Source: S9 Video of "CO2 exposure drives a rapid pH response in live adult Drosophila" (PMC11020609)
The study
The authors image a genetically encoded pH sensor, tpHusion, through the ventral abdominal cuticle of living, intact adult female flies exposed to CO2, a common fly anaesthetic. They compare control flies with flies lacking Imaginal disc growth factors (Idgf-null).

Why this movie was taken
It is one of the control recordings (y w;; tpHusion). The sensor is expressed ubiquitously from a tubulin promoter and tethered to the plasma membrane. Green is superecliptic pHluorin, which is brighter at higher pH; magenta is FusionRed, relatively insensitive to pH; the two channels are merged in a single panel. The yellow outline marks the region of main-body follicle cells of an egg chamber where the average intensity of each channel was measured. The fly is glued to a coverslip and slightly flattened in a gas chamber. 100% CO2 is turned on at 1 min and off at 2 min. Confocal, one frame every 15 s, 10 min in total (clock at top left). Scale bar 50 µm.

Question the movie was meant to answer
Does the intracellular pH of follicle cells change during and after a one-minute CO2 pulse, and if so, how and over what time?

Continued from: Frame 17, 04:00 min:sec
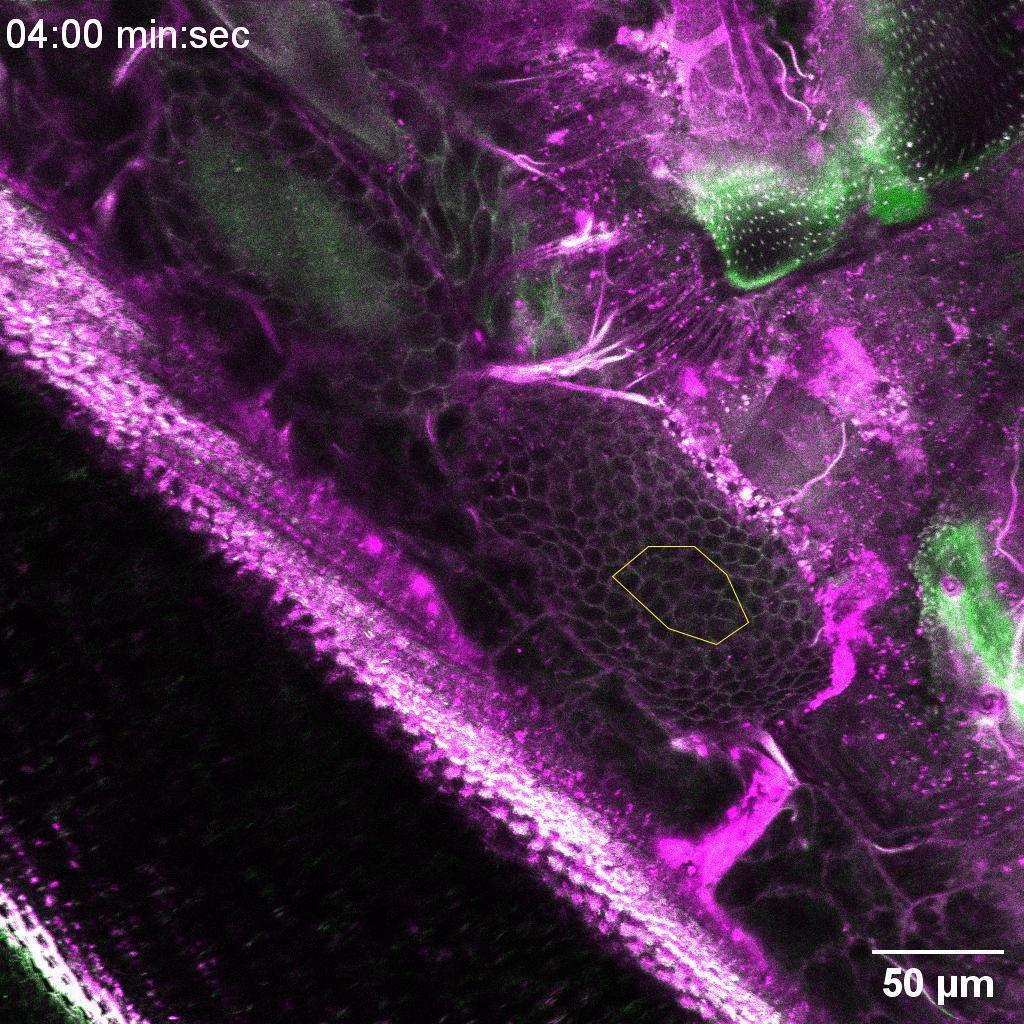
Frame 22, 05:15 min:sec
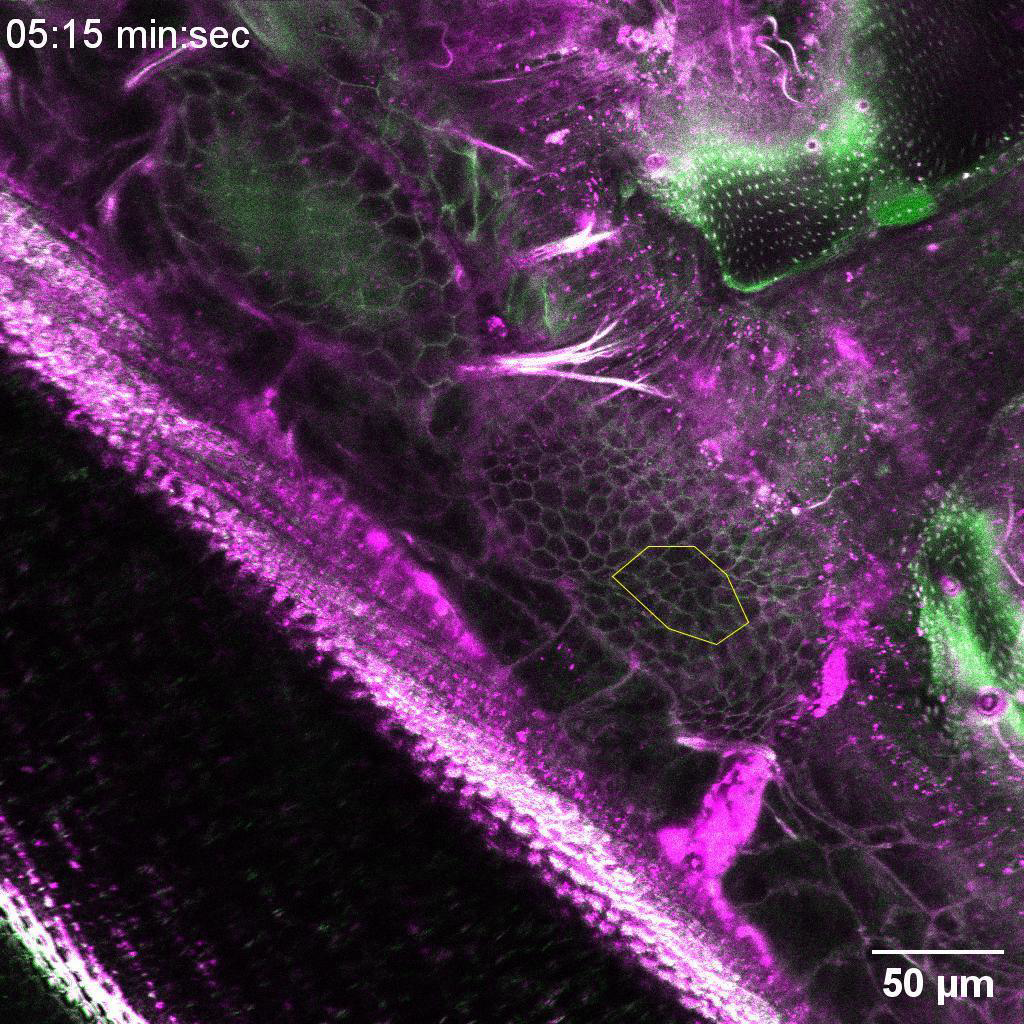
The follicle cells are still recovering, more slowly than in the first two minutes after the gas, and the ovary is moving again. Within the outlined region the pHluorin-to-FusionRed ratio rises in every frame from 04:15 to 05:15, and almost nine-tenths of the loss has now been regained. Residual CO2 is probably still leaving tissue and haemolymph, with acid export helping to draw pH back toward rest. The neighbouring chamber barely gains over the same minute and stays well below its resting ratio. The chambers may recover at different rates, but it sits at a different depth and FusionRed-rich sheath overlies it, so focus could mask some of its recovery.

The outlined cells swing back and forth by 5 to 10 µm, the chamber's lower attachment shifts, and cells briefly look stretched at 04:45. Repeated reversals show that contraction has returned, probably by the ovarian muscle sheath. Contractility thus resumes after pH recovery has begun but before it is complete; this order fits partial relief of acidosis, but equally loss of a direct CO2 effect on nerve or muscle.

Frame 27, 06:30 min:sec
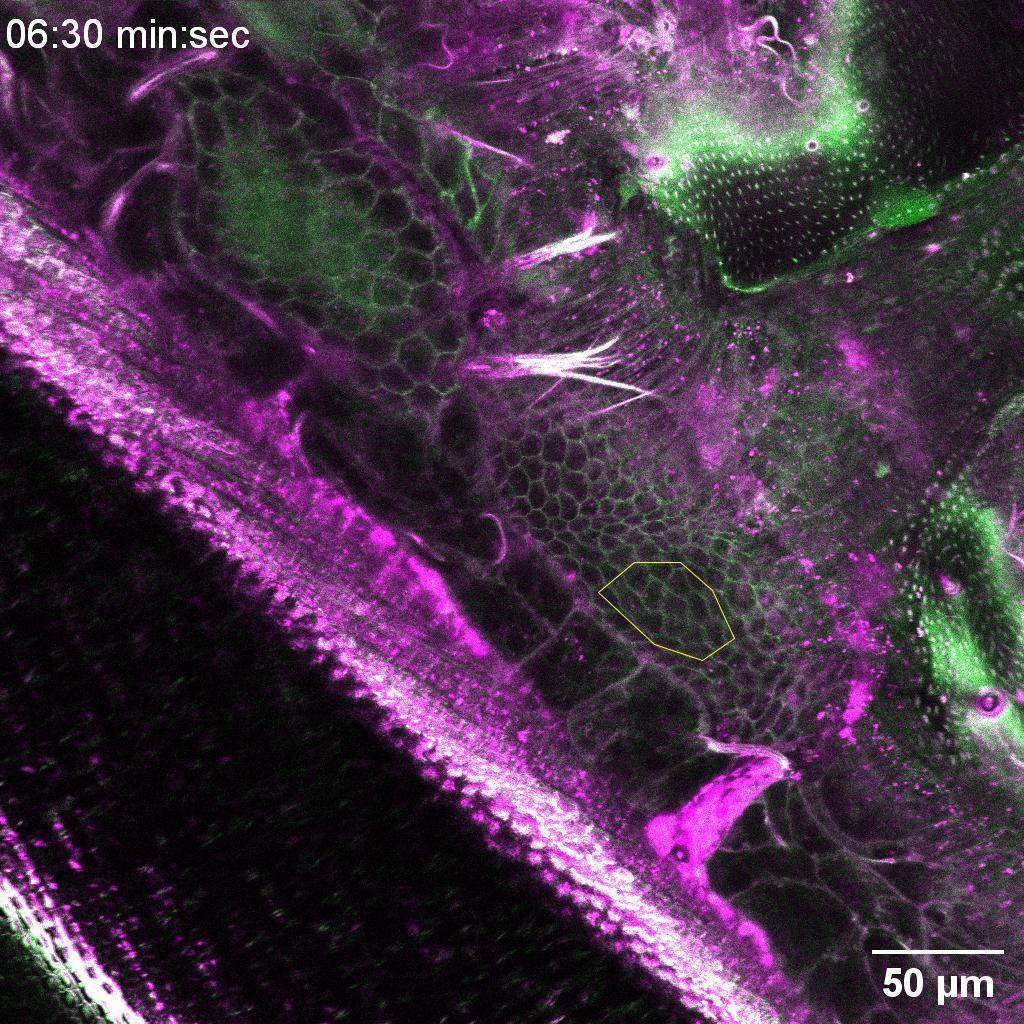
The follicle cells return to their starting pHluorin-to-FusionRed ratio at about 06:00, four minutes after CO2 stopped, and keep rising. By 06:30 the outlined cells stand slightly above their pre-gas ratio. This last part of the recovery is slower than the first two minutes but has not levelled off. In principle, acid export or bicarbonate uptake during a CO2 load can leave an alkaline overshoot once the gas leaves, but it is too early to claim one: FusionRed is dimmer than before the gas, partly because less overlying haze is in focus, and pHluorin itself has not yet reached its starting brightness. The neighbouring chamber's follicle borders are gaining too but remain below their starting ratio.

The ovary keeps contracting: the outlined chamber shifts by roughly 10 µm around 06:00, its attached lobe swings both ways, and cells look briefly stretched at 06:15. Muscle activity is thus sustained, not a single twitch.

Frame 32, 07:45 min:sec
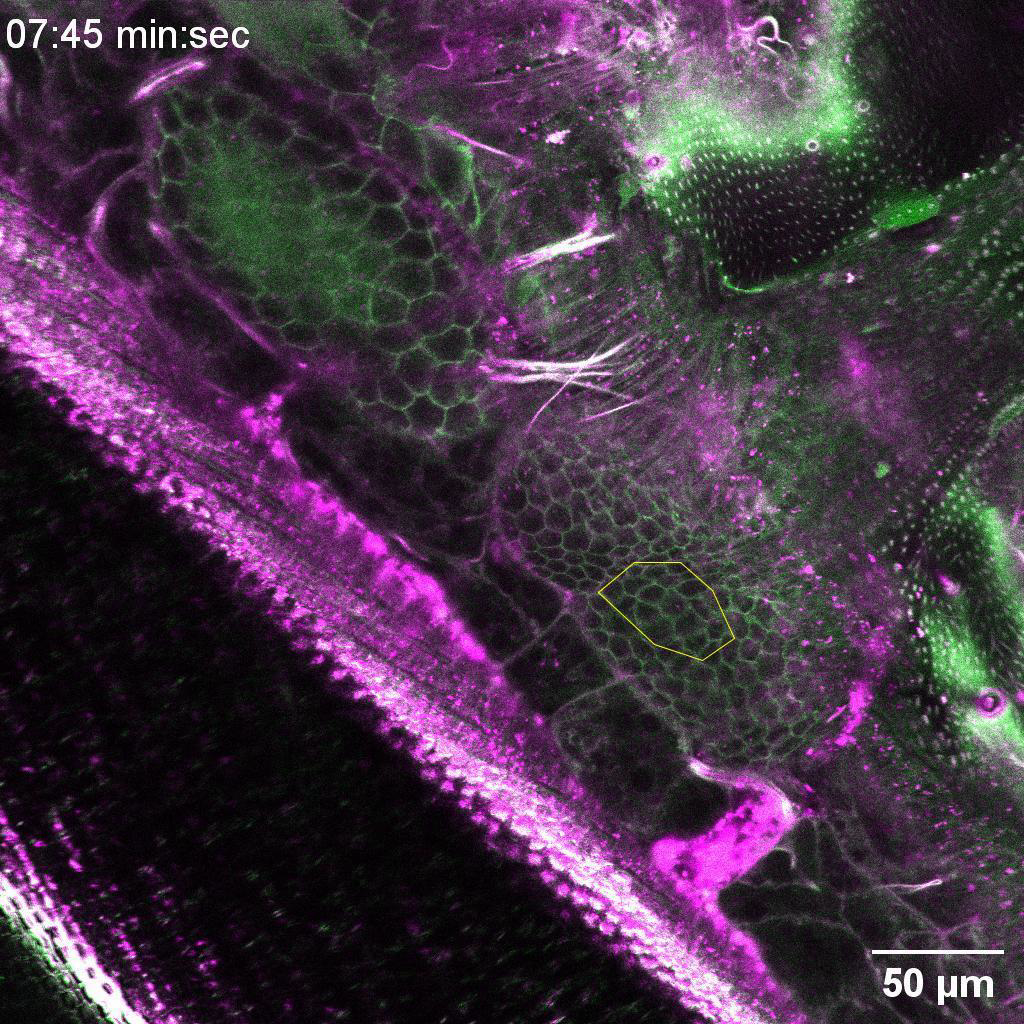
The follicle cells are drifting past their starting pHluorin-to-FusionRed ratio, nearly six minutes after CO2 stopped. The outlined cells' ratio rises through 07:15 and, after a brief dip as the chamber contracts at 07:30, stands nearly a fifth above its pre-gas level at 07:45. pHluorin has by then regained its starting brightness while FusionRed stays somewhat dimmer. The neighbouring chamber keeps rising too but has not reached its starting ratio. Bicarbonate retained from the CO2 load, or continued acid export, could produce a mild alkaline overshoot; loss of FusionRed through bleaching or reduced haze could account for part of it.

The ovary makes a particularly clear contraction: at 07:30 the outlined chamber's visible honeycomb shortens as its lower attachment is drawn inward by about 10 µm, and it largely re-extends by 07:45. Sheath muscle is the probable motor. The epithelium returns to the same polygonal packing, so it absorbs this squeeze elastically, without visible tearing.

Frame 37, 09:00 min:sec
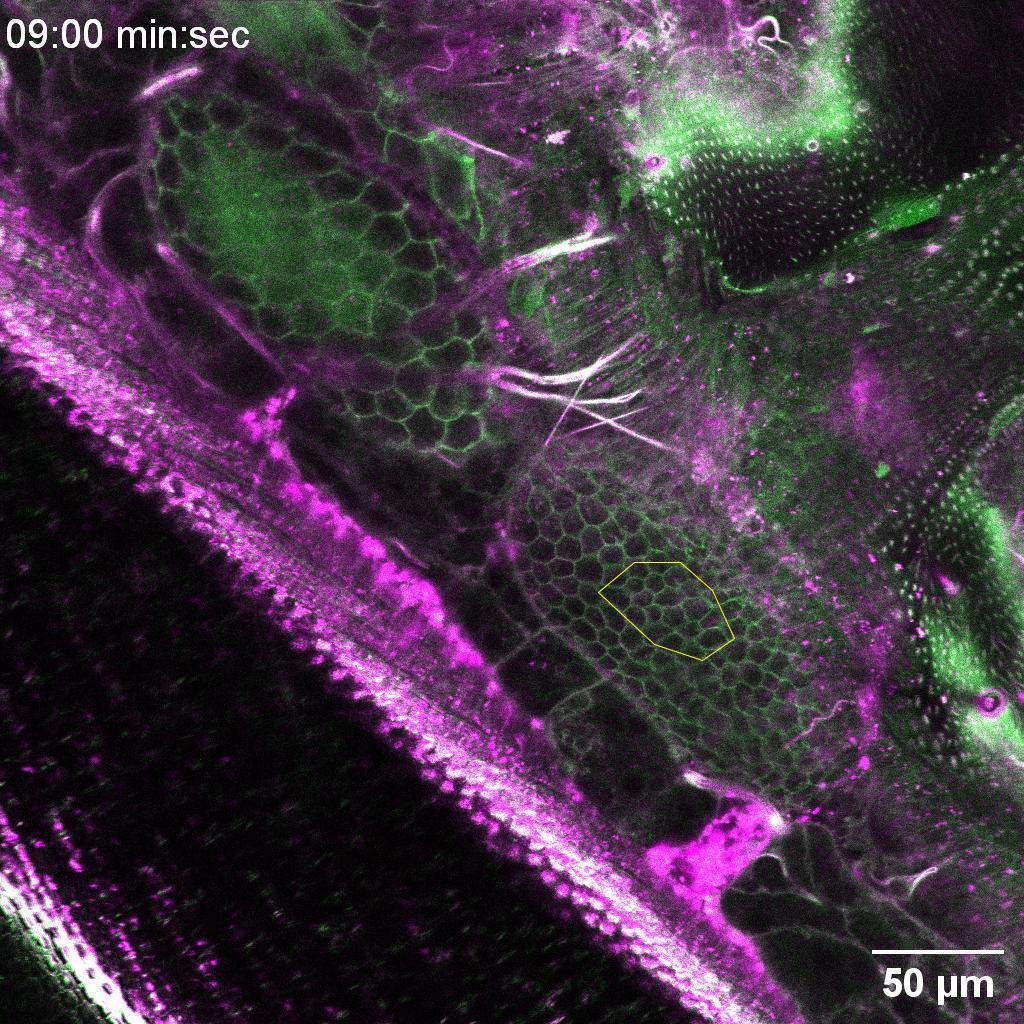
The follicle cells pause at a raised pHluorin-to-FusionRed ratio, seven minutes after CO2 stopped. In the outlined region it stays level from 07:45 to 09:00, nearly a fifth above its pre-gas value, so acid production and export may be balanced for now at a slightly alkaline set point, unless FusionRed loss explains the offset. The neighbouring chamber is still catching up: its pHluorin rises steadily while its FusionRed does not change, so this is probably real late recovery and not just better focus, and it reaches about its starting ratio by 09:00. Signal inside that chamber rises in parallel, which suggests that the tissue within it is recovering as well.

The ovary contracts again. Outlined cells look stretched at 08:30, the chamber narrows at 08:45 while the neighbouring cells and tracheae slide toward it, and by 09:00 it has broadened back into regular polygons. A fine thread over the chamber, probably a tracheole, is tightly wavy at 08:45 and straighter at 09:00. Such slack would let air supply follow a moving organ without being torn.

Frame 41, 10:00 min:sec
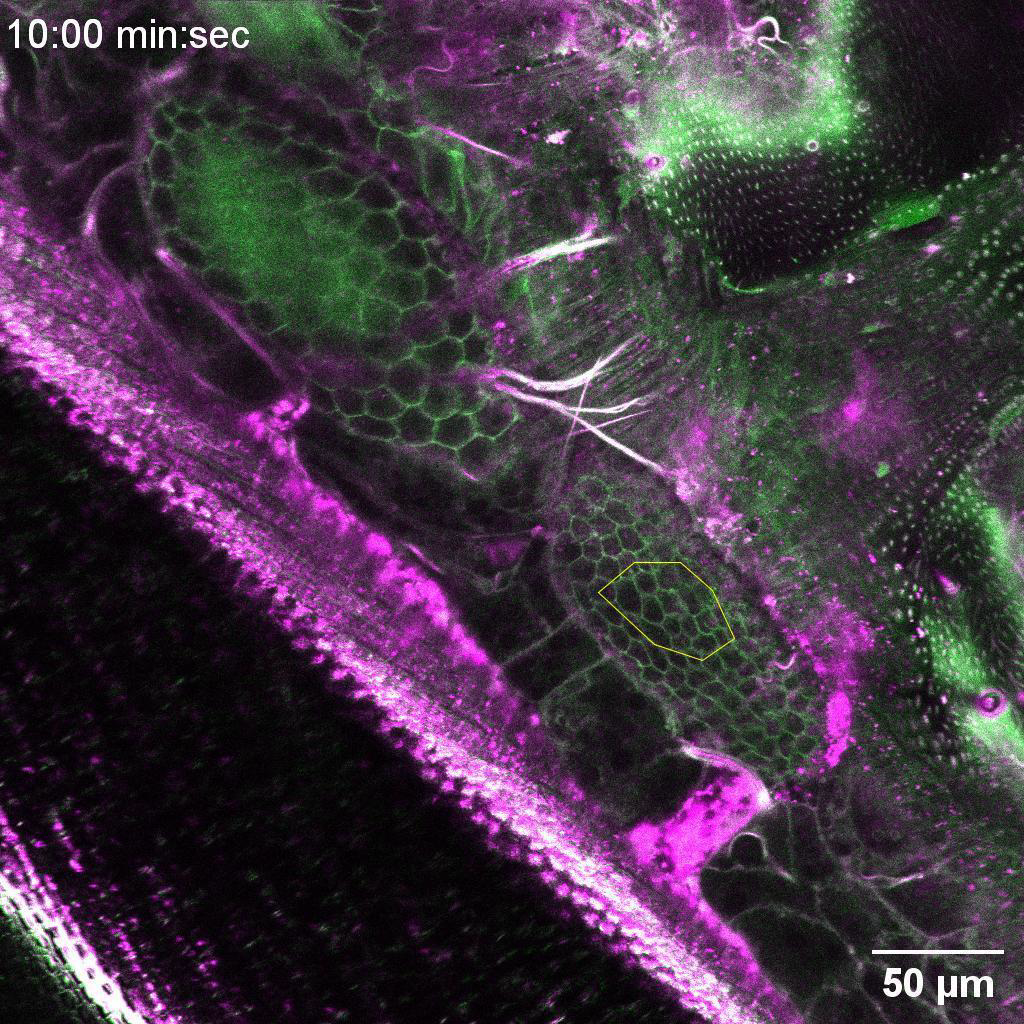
The follicle cells end the recording with their pHluorin-to-FusionRed ratio still edging upward, eight minutes after CO2 stopped. In the outlined region it rises a few percent through 09:15 and 09:30, before the chamber changes shape, and finishes roughly 15 to 25% above its pre-gas level. pHluorin itself now exceeds its starting brightness, so dimmer FusionRed cannot be the whole explanation and a mild alkaline overshoot is likely here, although its size in pH units is unknown. The neighbouring chamber ends near its starting ratio. The recording thus shows a reversible acid load: onset within seconds, persistence to the end of the pulse, and recovery spread over minutes, two-thirds complete by 04:00 and back to the starting ratio at about 06:00.

The ovary is still contracting. Cells near the chamber's lower attachment look squeezed at 09:30; by 09:45 the visible honeycomb has narrowed, its upper end is displaced by nearly 20 µm, and the fine probable tracheole recoils into a tighter curl by 10:00. Unlike the squeeze at 08:45, this narrowing persists for 15 s, through sustained sheath tension or chamber rotation. The epithelium remains continuous, so neither CO2 nor repeated contraction has visibly torn it.

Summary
Follicle cells keep cytosolic pH near neutral by balancing acid production and CO2 hydration against buffering and acid export. CO2 probably reaches them through the tracheae and crosses their membranes, yielding protons and bicarbonate. At rest (00:00–00:45) the outlined cells held a steady pHluorin-to-FusionRed ratio while the ovary contracted. The ratio was already about a third lower at 01:00, had lost most of its eventual drop by 01:15, and bottomed out roughly two-thirds below rest at 01:45–02:00. It began rising within about 30 s of gas-off, had regained about a third of the loss at 03:00, two-thirds at 04:00 and nearly nine-tenths at 05:15, and crossed its starting value at about 06:00. It then drifted to roughly 15–25% above start by 10:00. The slow return fits CO2 washout, which lets protons and bicarbonate recombine, probably helped by acid export. The organs lurched as the gas came on and were still from about 01:15 to 02:15; the chamber then slid one way, and reversing contractions resumed at about 03:30–04:00. The epithelium stayed continuous throughout, so neither the acid load nor the contractions visibly damaged it.

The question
Yes: follicle cells acidify during the CO2 pulse and recover afterwards. The fall takes well under a minute, and the return to the starting ratio about four minutes after gas-off. Compare 00:00, with pHluorin on the borders, with 01:15 and 02:00, when FusionRed predominates; 03:00 is a faint return, 04:00 incomplete, 06:00 back at the start and 10:00 above it. Persisting FusionRed, crisp acidified honeycombs at 01:45 and the neighbouring chamber's acidification and slower recovery argue against focus loss alone. Three sister control recordings show the same rapid fall and slow recovery, returning to their starting ratio between about 07:00 and 08:45, so this chamber is on the fast side. The merge is not calibrated, so absolute pH and the depth of the drop in pH units remain unknown.

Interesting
First, the ovary falls still under CO2, and reversing contractions return only when over half of the lost ratio has been regained. Whole-field movement also drops late in the pulse in sister controls. CO2 is reported to block glutamate receptors at fly neuromuscular junctions and to acidify haemolymph (PMC4609961), yet ovarian contractions are myogenic, and no direct innervation of ovariole-sheath muscle was detected (PMC1526757). Acid acting on the muscle itself is therefore a reasonable guess, but the one-way slide begins with the first pH rise, so the order alone cannot settle it. Imaging muscle calcium and pH together, with CO2 compared against nitrogen and a weak acid, would test this.

Second, the ratio ends above its start, with pHluorin brighter than at 00:00. Acid export or bicarbonate uptake during the load could leave an alkaline overshoot. Confidence is moderate for this chamber: three sister controls end only about 4–7% above start, and FusionRed loss could explain so small an offset. Calibrated z-stack ratios, a no-CO2 control and transporter inhibition or knockdown would test it.

Third, the neighbouring chamber's interior loses about four-fifths of its pHluorin signal during the pulse and regains most of it by 10:00, and the oocyte of a sister control does much the same while its FusionRed stays constant. The germline therefore probably acidifies and recovers too, apparently more slowly than the outlined follicle cells. Confidence is moderate here, because focus changed and yolk autofluorescence may supply the residual haze; sensor-free flies and germline-only tpHusion would separate these.

